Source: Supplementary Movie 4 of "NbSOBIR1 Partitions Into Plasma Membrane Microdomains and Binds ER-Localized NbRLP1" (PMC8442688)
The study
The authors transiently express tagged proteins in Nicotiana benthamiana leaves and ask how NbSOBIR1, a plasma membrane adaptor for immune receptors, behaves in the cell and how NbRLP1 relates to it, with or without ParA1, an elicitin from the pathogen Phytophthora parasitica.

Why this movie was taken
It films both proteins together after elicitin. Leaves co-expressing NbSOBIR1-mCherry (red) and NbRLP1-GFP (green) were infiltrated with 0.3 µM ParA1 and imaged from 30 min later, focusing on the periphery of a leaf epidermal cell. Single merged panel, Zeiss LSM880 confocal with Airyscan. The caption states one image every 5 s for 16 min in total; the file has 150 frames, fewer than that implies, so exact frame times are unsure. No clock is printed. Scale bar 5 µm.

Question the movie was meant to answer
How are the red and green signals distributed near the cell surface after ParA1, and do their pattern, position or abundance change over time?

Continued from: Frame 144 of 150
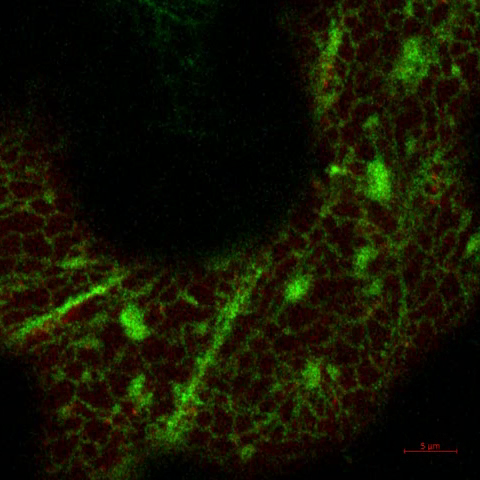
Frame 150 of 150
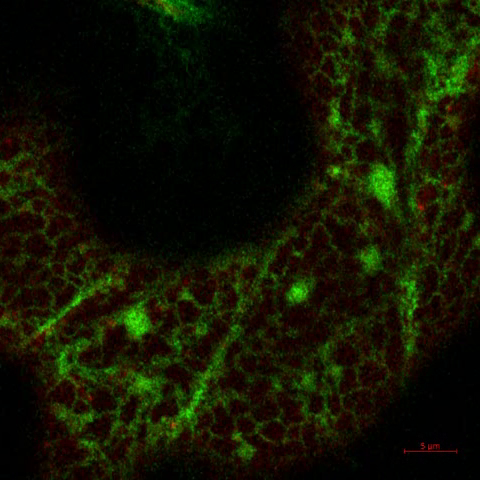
The diagonal ER stream runs in pulses again, and NbSOBIR1 travels with one of them. NbRLP1-labelled ER thins along the track while crowded ER builds up around the small patch beyond its lower end. The track then refills in one frame with NbSOBIR1 along much of its length; one frame later it is densest in NbRLP1, with little NbSOBIR1 except near the lower end. Sequential scanning blurs this comparison, but the changing mixture still fits separate carriers, probably Golgi or endosomes, sharing actin with the ER.

The patch beneath the left bundle stretches toward a passing strand, then rounds up in place, supporting locally held, deformable ER. The upper-right mass opens as an outer right-flank strand forms. In the otherwise empty region, a dense NbRLP1 strand ends with NbSOBIR1 along it. The signal there was several times weaker a few frames earlier, when NbRLP1 was at least as bright, so it is not bleed-through, and that deeper ER is not always free of NbSOBIR1, as I had noted.

NbSOBIR1 remains mainly a diffuse surface layer and NbRLP1 mainly ER-like. The movie shows vigorous traffic but no lasting redistribution. A companion movie of an untreated cell with both proteins shows the same arrangement and similar ER streaming, so neither can be credited to ParA1.

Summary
This epidermal cell keeps most visible NbRLP1 and NbSOBIR1 in different, closely apposed membranes. NbRLP1-GFP marks cortical ER, while NbSOBIR1-mCherry forms a diffuse layer, probably plasma membrane, that fills the ER meshes. A smaller share of the NbSOBIR1 signal follows the NbRLP1-labelled ER.

The file shows one recording three times: NbRLP1 (frames 1–50), NbSOBIR1 (51–100) and both merged (101–150). Each pass starts about 30 min after ParA1 and lasts about 4 min at 5 s per frame, or 16 min if it spans the stated duration. NbSOBIR1 was imaged about half a frame after NbRLP1, so moving structures are offset between channels.

Early in each pass, the ER is mainly polygonal. From about a third of the way in, it repeatedly gathers into strands that loosen and switch tracks. A curved right-flank bundle forms near frames 39 and 139, then gives way to a diagonal stream that pulses until the end. Myosin pulling ER along actin probably drives this. NbRLP1-rich patches stretch, round up and apparently coalesce. NbSOBIR1-rich bodies appear along the strands. Focus sinks slowly into the cell, returns to the surface near frames 31, 81 and 131, then sinks again, while NbSOBIR1 loses about 55% of its brightness, probably mostly by bleaching.

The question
The movie answers the distribution question fairly clearly but cannot by itself answer the ParA1 question. NbRLP1 is in ER-like tubules, strands and patches (frames 1, 36); NbSOBIR1 is in a diffuse surface layer with puncta (51). Merged frames 101–113 show the layer inside NbRLP1-labelled meshes.

Pattern and position change continually: ER strands form and dissolve, and some carry NbSOBIR1 (130–150). Neither protein shows lasting redistribution or mass internalisation. NbRLP1 falls by only about 18%. Brightness loss cannot be separated from bleaching and focus, so protein abundance is not resolved. The companion untreated movie with both proteins shows the same ER-like NbRLP1, diffuse NbSOBIR1 and streaming, so these do not need ParA1. Overlap does not demonstrate binding.

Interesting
1. NbSOBIR1 on the strands varies in its ratio to NbRLP1 (125–150), reaching about twice that of the large ER patches. It may ride in Golgi or endosomes using the same actin, or in an uneven ER pool. Bleed-through alone is unlikely, since deep ER bright in NbRLP1 can show almost none. Confidence is low to moderate, because channels were scanned in turn. Organelle markers and simultaneous detection would test this.

2. Stationary NbSOBIR1 puncta may be favoured by ParA1. In the companion movies of NbSOBIR1 alone, about 37 puncta per frame are detected after ParA1 and about 70% are found again at the same site 24 frames later, against about 10 and 4% without it. Here the values are about 14 and 20%, against about 4 and almost none in the untreated cell with both proteins. Confidence is low: there is one cell each, with different brightness, focus and possibly frame interval. Replicate cells, mock treatment and endocytosis and plasma membrane domain markers would test this.

3. NbRLP1-rich patches deform, yet some stay in place beside moving strands, and pairs appear to coalesce (27–50, 130–144). They may be ER sheets held at ER–plasma membrane contacts, which in N. benthamiana mark stationary spots on the ER [PMC5100027]. Confidence is moderate for deformable ER, low for tethering. Contact-site markers (VAP27, SYT1), photobleaching recovery and actin or myosin inhibitors would test this.

4. Most visible NbRLP1 remains in ER while NbSOBIR1 reaches the surface, with or without ParA1. NbRLP1 may be slow to leave the ER, or overexpression may overload its folding. Confidence is high for the difference, low for the cause. Lower or native expression, glycan-maturation (Endo H) assays and NbSOBIR1 silencing would distinguish these.

